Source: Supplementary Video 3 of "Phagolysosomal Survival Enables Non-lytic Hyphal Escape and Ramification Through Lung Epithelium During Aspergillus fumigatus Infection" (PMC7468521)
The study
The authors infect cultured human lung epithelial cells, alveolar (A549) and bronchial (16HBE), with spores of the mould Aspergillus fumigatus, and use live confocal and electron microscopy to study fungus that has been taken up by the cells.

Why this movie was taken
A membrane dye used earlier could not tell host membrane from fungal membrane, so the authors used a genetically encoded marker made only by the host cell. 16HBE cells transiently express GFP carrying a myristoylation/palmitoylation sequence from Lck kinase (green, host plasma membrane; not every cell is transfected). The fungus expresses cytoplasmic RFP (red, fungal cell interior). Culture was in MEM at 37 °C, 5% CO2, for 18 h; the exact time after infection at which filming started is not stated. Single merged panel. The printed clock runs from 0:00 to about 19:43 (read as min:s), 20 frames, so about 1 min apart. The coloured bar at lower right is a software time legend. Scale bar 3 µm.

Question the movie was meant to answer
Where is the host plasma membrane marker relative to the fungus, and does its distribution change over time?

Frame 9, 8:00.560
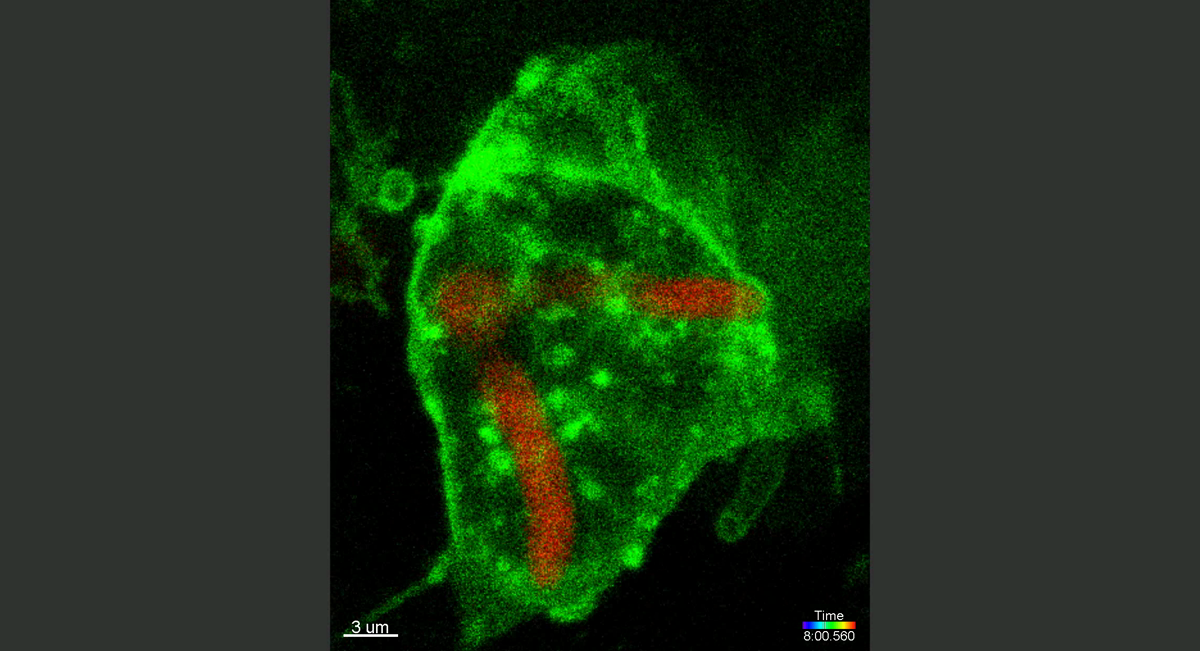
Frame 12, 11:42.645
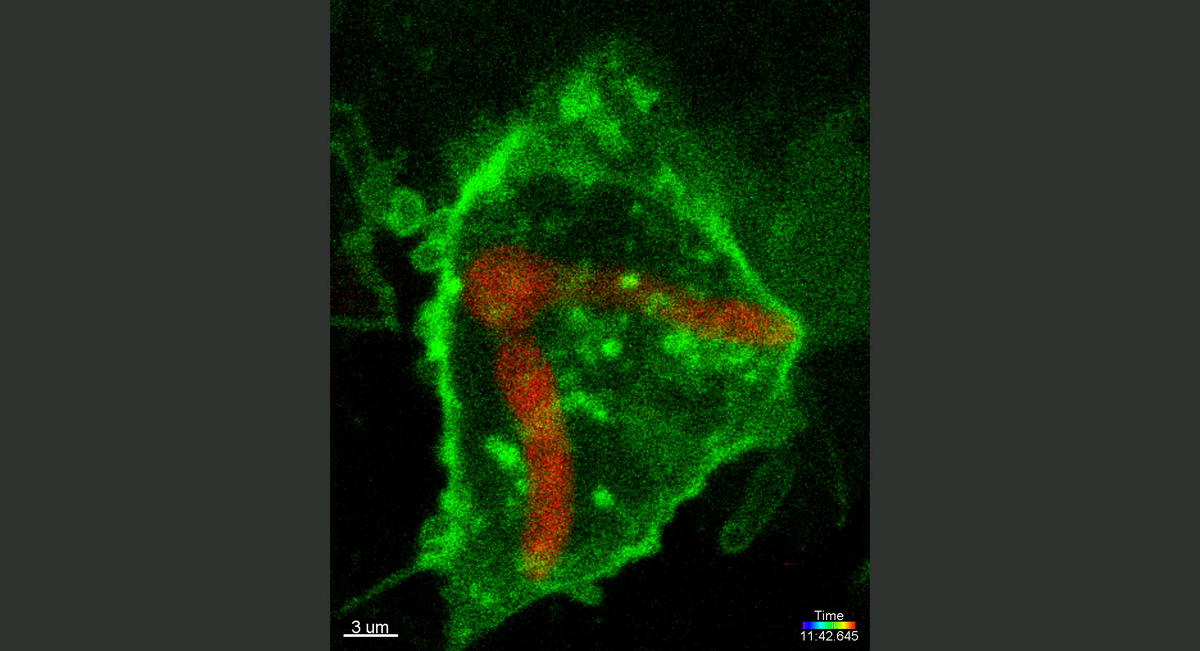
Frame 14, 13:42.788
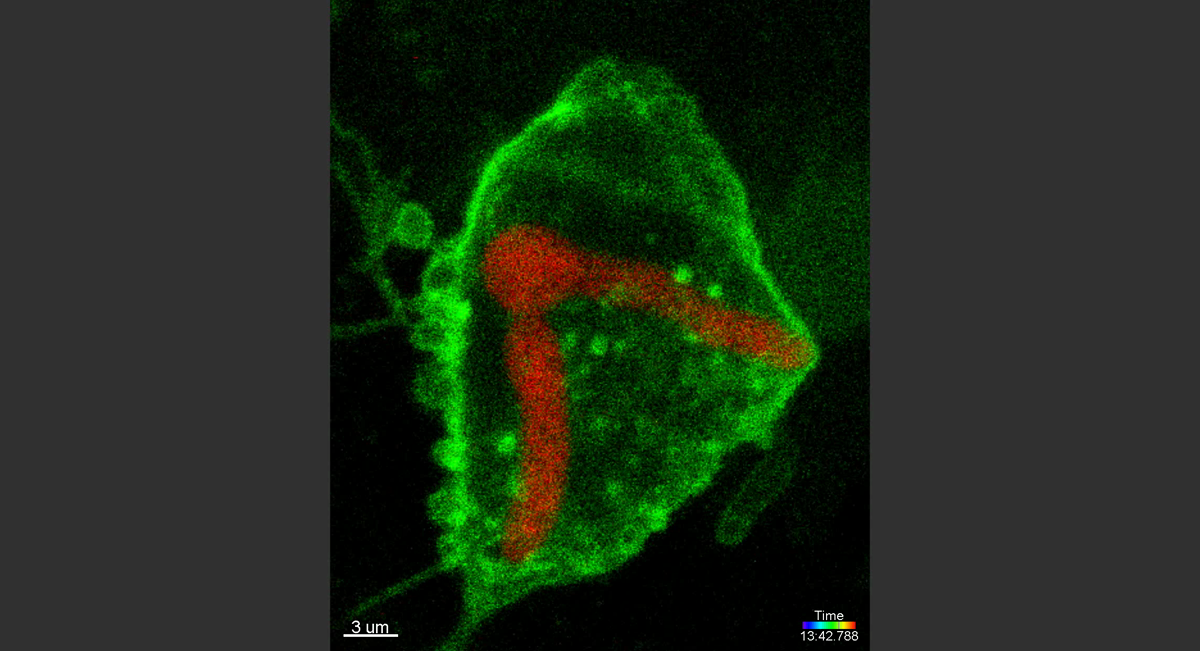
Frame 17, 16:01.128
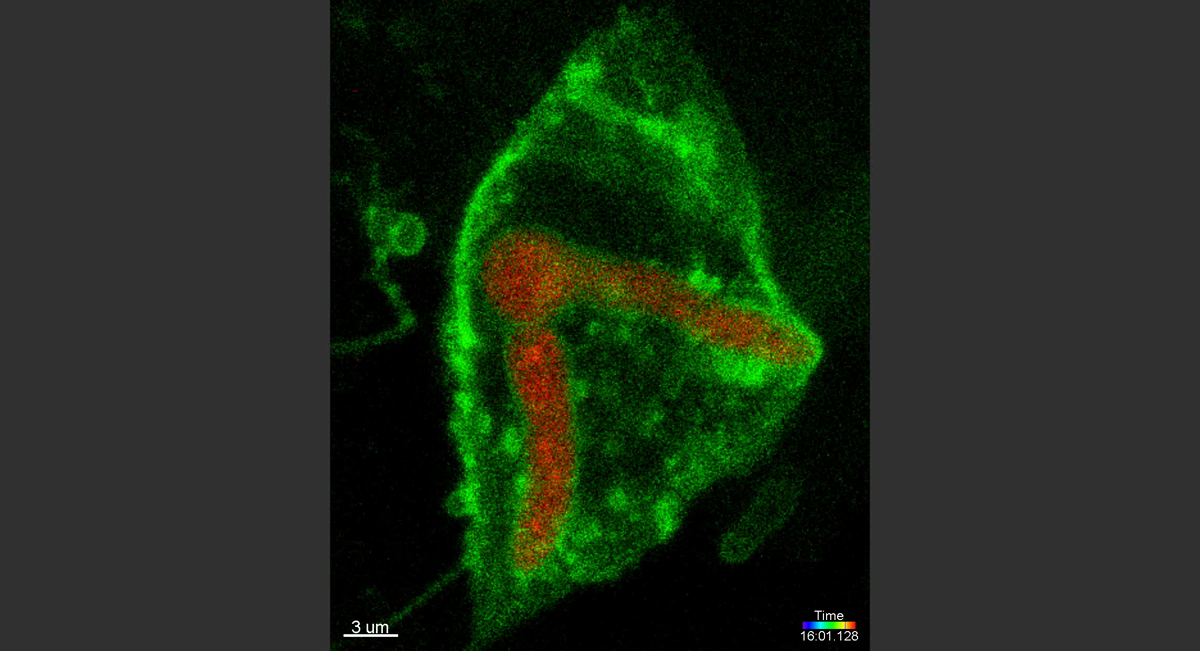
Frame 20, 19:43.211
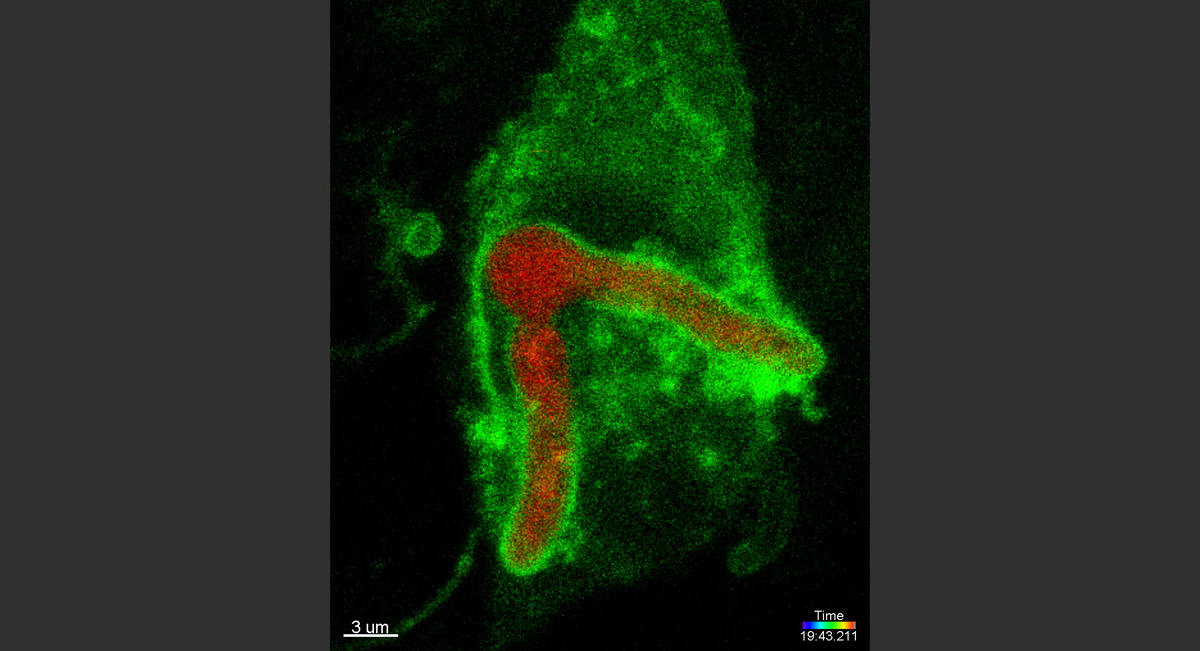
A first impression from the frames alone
A dense host-membrane mass builds at the tip-border contact before the sheath is clear, forming a collar-like structure. Seen: marker behind the leading tip is modest at 13:42, lines its flank at 14:00, is a dense patch at 16:01 and a mass several micrometres long at 18:01-19:43, with added marker on the nucleus-facing flank. The tip lies beyond most of the mass, at or past the cell corner. Inference: this could be folded surface membrane or clustered vesicles at a phagosome mouth, membrane supply for a tip leaving the cell inside a membrane finger, or a response to mechanical stress. Appearing before the clear sheath, it could be where marker enters the phagosome.

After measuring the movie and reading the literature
Host membrane piles up beside an escaping hypha
In the one infected lung cell filmed, host membrane gathers into a dense lump beside the fungal tip pressing on the cell edge; the authors already describe and picture this, and the movie does not show whether the lump supplies the membrane sheath around the fungus.

What the mass is made of and what it does cannot be tested here: that needs Z-stacks, vesicle or actin markers and photoactivation, and there is one cell in one movie. The other two movies lack the marker.

A germling of Aspergillus fumigatus lies inside a bronchial cell whose surface membrane is green, and one of its two tubes presses into a corner of the cell. The first reader saw membrane build up beside that tip before a sheath became clear.

The build-up is seen. A fixed box beside the tip brightened from 111 to 193 over frames 13-20 while the field stayed flat. A compact mass grew from 3.4 to 13.3 µm2, and a second appeared on the other flank in frames 19-20. Gain, saturation and tip motion do not explain it.

Several measurements narrow the claim. The same flank was about as bright in frames 10-11 as in 16-18, and other edges held larger masses earlier. 'Collar' means only two bright flanks in one plane. The order is mixed. The compact mass, at frame 16, comes one frame before the sheath around the whole germling. But a two-sided rim is already seen at the tip in frame 15, then in the next segment in 16, then further back and on the lower tube in 17. So the mass does not lead the first rim, and most of it arrives after the sheath. One-frame lags are insecure, since a frame is duplicated and the clock is irregular.

The tip-first order fits plasma membrane entering the phagosome from the border, which is the authors' own model (Fig 8). It does not show that the mass is the source: only one of two tubes has a large mass, and in frame 17 the far lower tube has a stronger rim than nearer upper parts. A focus or cell-shape change over the same frames may contribute to both.

The simplest inference is surface membrane bunched where the hypha strains the corner. It joins the border and carries a bleb, and electron micrographs of another escaping germling show convoluted host membrane. Clustered vesicles remain possible.

The source paper already has the phenomenon: accumulation at tips before escape, citing this movie, 'strained' membrane at escape points, and Fig 5G-I of this very cell. Candida work on actin cuffs and tunnels is related but different. What is left as new is a size and a frame order in one cell.

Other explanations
1. Focus or cell-height change as main cause: about 15% (contributor about 60%). For: between frames 14 and 18 the neighbour's green falls from 40 to 17, the outline grows out of the field and the nuclear shadow shrinks. A tilted germling could also give an ordered rim. Against: hyphal width stays mostly 2.1-2.6 µm, the outside ring keeps its contrast, the field mean is flat while the mass rises. The rod's fading (39 to 30) is ambiguous.
2. The mass itself is the marker's entry site or reservoir: about 15%; not exclusive of bunched membrane. For: it lies by the border-directed tip, and two-sided rim onset runs tip (15), second segment (16), third segment and lower branch (17). Against: the tip rim precedes the compact mass; in frame 17 the distal lower branch (34/28) is stronger than the fourth upper segment nearer the mass (13/13); frames 10-11 had a bright flank but no sheath. My earlier a check profiles, contaminated by vesicles and border, showed no ordered spread; a check does show a partial one.
3. Clustered recycling vesicles or exocytic supply: about 15%. For: nearby mobile vesicles, ring profiles in Fig 5I. Against: no delivery event resolved, no marker.
4. Display gain, saturation or tip motion: rejected.

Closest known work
Nearest: PMC7468521 (source, opened): same cell, same accumulation, same sequence in Fig 5G-I, and the entry model in Fig 8. Left as new: only the measured size and the frame-by-frame order in one cell.
PMC5897098 (passages read): F-actin cuff at the neck of tubular phagosomes holding Candida hyphae in macrophages, with a diffusion barrier; acylated Lyn11-GFP is lower in the cup. Same: neck structure around a hypha. Differs: actin, uptake not escape, barrier not gate.
PMC8755444 (passages read): epithelial Candida invasion pockets, actin cuff at the neck, convoluted and blebbing host membrane, lysosome exocytosis. Differs: candidalysin-driven, hypha entering from outside.
PMC9246882 (passages read): Candida transcellular tunnels; membrane dye envelops hyphae, outward stretching at exit, galectin-3 ring at some exits. Differs: organism; no membrane mass in the passages read.
PMC3694848 (abstract only): BTK/Vav1 cuffs around Candida hyphae. PMC2920849 (abstract only): Cryptococcus phagosome emptying inhibited by Arp2/3 actin.

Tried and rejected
The first tip-aligned measurement was wrong for frames 14-20 because the grey margin entered the red mask; redone in a check. The unopened blob area merged vesicles and border and did not separate early from late frames until 19-20. The upper-branch ring index in a check rose at frame 15 (1.49) but was open to nearby vesicles. The a check profiles were too noisy to order the sheath, and my earlier statement that no ordered spread was found is withdrawn: the median-based rim score of a check, which detects the late sheath and stays low in frames 10-14 (weaker side at most 9), shows a partial tip-first order. Gain, saturation and tip motion rejected as causes.

